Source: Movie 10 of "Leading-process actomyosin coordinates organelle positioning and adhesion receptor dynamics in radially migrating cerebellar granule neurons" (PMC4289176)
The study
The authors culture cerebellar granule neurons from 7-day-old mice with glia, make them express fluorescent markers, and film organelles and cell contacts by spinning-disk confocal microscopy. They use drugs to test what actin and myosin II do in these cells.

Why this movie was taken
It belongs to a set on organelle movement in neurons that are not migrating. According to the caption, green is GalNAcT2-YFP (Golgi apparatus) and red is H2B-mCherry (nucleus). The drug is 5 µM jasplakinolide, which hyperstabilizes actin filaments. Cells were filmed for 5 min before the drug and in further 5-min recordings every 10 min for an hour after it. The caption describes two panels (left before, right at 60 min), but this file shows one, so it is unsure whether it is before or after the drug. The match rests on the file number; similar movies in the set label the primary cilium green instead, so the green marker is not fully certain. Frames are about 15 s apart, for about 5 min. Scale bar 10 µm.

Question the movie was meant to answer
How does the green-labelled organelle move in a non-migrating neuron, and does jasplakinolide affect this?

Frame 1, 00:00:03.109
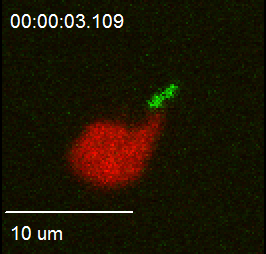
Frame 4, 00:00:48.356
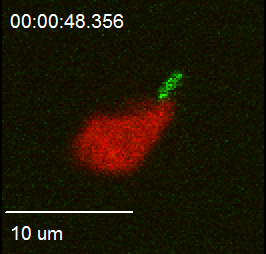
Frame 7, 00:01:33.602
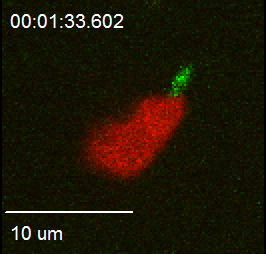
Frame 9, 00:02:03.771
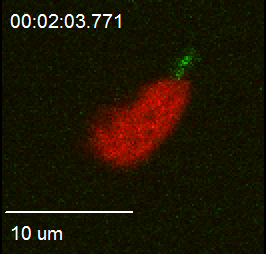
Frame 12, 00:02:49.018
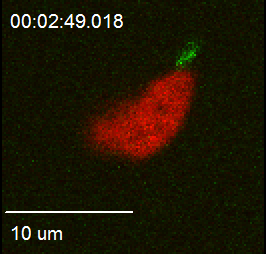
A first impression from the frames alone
A cell filed as non-migrating moves its organelle and nuclear front several micrometres in under 5 min. Seen: the nuclear front and the organelle both advance more than 5 µm toward the organelle side, while the rear advances clearly less. Uniform stage drift cannot produce the difference between front and rear. Background: in granule neurons, the Golgi–centrosome and nucleus advancing together is a hallmark of nucleokinesis. Inference: this cell is either migrating, repositioning its nucleus inside a stationary soma, or in a before-drug recording. If it is the 60-min jasplakinolide recording, large organelle and nuclear movement would be continuing with stabilized actin, which would change the reading of the experiment.

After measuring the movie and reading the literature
A "stationary" neuron's nucleus advances, probably before drug
In one nerve cell filed as not migrating, the nucleus stretched and moved about 5 micrometres along with its Golgi in under five minutes, but the paper's own figure suggests that this is the recording made before the drug, so it looks like an ordinary migration step and not movement that persists despite the drug.

What could not be tested comes first: the file has no fiducial, membrane marker, z-stack or second panel. Drug state and whole-cell migration are therefore inferred, from one cell.

The movement itself is real. In under five minutes the green body and the nuclear front moved about 5.5 and 6.1 µm along one axis, and the nuclear rear 3.6 µm. The nucleus lengthened from 7.25 to 10.5 µm and narrowed from 5.1 to 4.0 µm. The front-rear difference held at 5 of 5 thresholds. The recording also shakes: nucleus and Golgi jump together in y (correlation 0.95), doubling the apparent path. Shaking or drift cannot stretch a nucleus, but part of the common 3.6 µm could be drift. Rear dimming and a rise in projected area suggest some tilt.

Drug state matters most. In Fig. 3C the "Pre" panel shows an elongated, curved nucleus with a straight Golgi track climbing past its front; an overlay made from this movie has similar direction and relative length. The "60 min" panel shows a rounder nucleus with a clustered track. The match is by eye, the time-point spacing differs, and the cell's net speed (0.019 µm/s) fits either state. I infer, at about 85%, that this is the pre-drug half. The reader's most consequential suggestion, movement continuing in stabilised actin, is not supported.

What remains resembles ordinary granule-neuron migration: Golgi ahead, nucleus drawn after it. A review describes tension at the proximal leading process pulling the soma, with no pushing force found at the rear. This fits front-led stretching, but force was not measured here. The paper's cut-off for migration is two cell-body lengths, which a 5 µm step does not reach.

Of five sibling recordings measured, one, the pre-drug panel of Movie 20, shows similar front-led elongation (front +3.4, rear +0.2 µm); its 60-minute panel does not. Nuclei in Movies 8 and 9 moved 0.7 µm or less.

A small caveat survives. The paper presents this assay as Golgi movement in the absence of cellular movement, yet in 2 of 4 recordings without drug, counting this one by inference, the nucleus moved more than 2 µm. Here nucleus and Golgi advanced 5.2 and 5.45 µm along the axis. Against generalising, control Movie 8's Golgi moved 2.0 µm with its nucleus moving only 0.7, and here 1.6 µm of Golgi shift was relative to the nucleus. The examples are few and chosen, so the effect on the averages is unknown. The migrating-cell experiment already reports nucleus and Golgi slowing together. The nearest known result is therefore the source paper itself, and little is new.

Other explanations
1) Stage drift alone: the shared jitter is real, but it cannot give the front-rear difference or the long-axis growth. 3% as sole cause; may add to the common 3.6 µm, and no fiducial can exclude that.
2) Nuclear tilt or focus change: the area, red sum and rear dimming support a contribution. It does not explain both ends and the Golgi advancing. 10% as main cause; not testable without z-stacks.
3) 60-min jasplakinolide recording: Fig. 3C panels argue against it by eye; the measured speed does not exclude it. About 10%.
4) Nuclear shift inside a stationary soma rather than a migration step: no membrane marker, not separable; about 30% within the best explanation.
5) Green is a cilium: the elongated 2.5-3.5 µm body differs from the round cilium puncta of Movies 18 and 20 and resembles the Golgi in Movie 7. 3%.

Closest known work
Nearest: PMC4289176 (opened; source). Golgi enters the leading process and the nucleus follows; migrating nucleus and Golgi both average about 0.009-0.010 µm/s and both slow under both drugs. Same choreography; here the cell is filed as stationary, and speed is measured over only 5 min. Left as new: only that one stationary-set example shows its nucleus advancing.
PMC7490296 (opened, passages): review; granule-neuron soma pulled by tension at the proximal leading process, no pushing force detected at the rear. Compatible.
PMC7080992 (opened, passages): review; saltatory nuclear movement into the leading process, extensive nuclear deformation in confined spaces. Compatible; not about cells filed as stationary.
PMC11310688 (opened, passages): nucleus and microtubule bundles advance together in mouse granule cells. Different probes.
PMC5331215 (opened, passages): microtubule translocation 0.011 µm/s in the granule-neuron leading process.
PMC4527285 (opened, passages): Sun1/Sun2 nucleokinesis; little overlap.
PMC6048600: tried, not available.

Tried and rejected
Searched averaged background for a fiducial: none. Varied the red threshold: result unchanged. Looked for the missing drug panel: this file decodes as one panel, as do Movies 8 and 9. Compared with the Fig. 3C 60-min panel: no match by eye. Tried speed as a test of drug state: not decisive. Frame-to-frame path speed rejected because of jitter. The green track in Movie 18 was unreliable (path 19 µm, probably object switching) and is not used. An earlier statement that almost none of the Golgi displacement was relative to the nucleus is narrowed: true along the axis (0.2 µm), not for the full vector (1.6 µm).

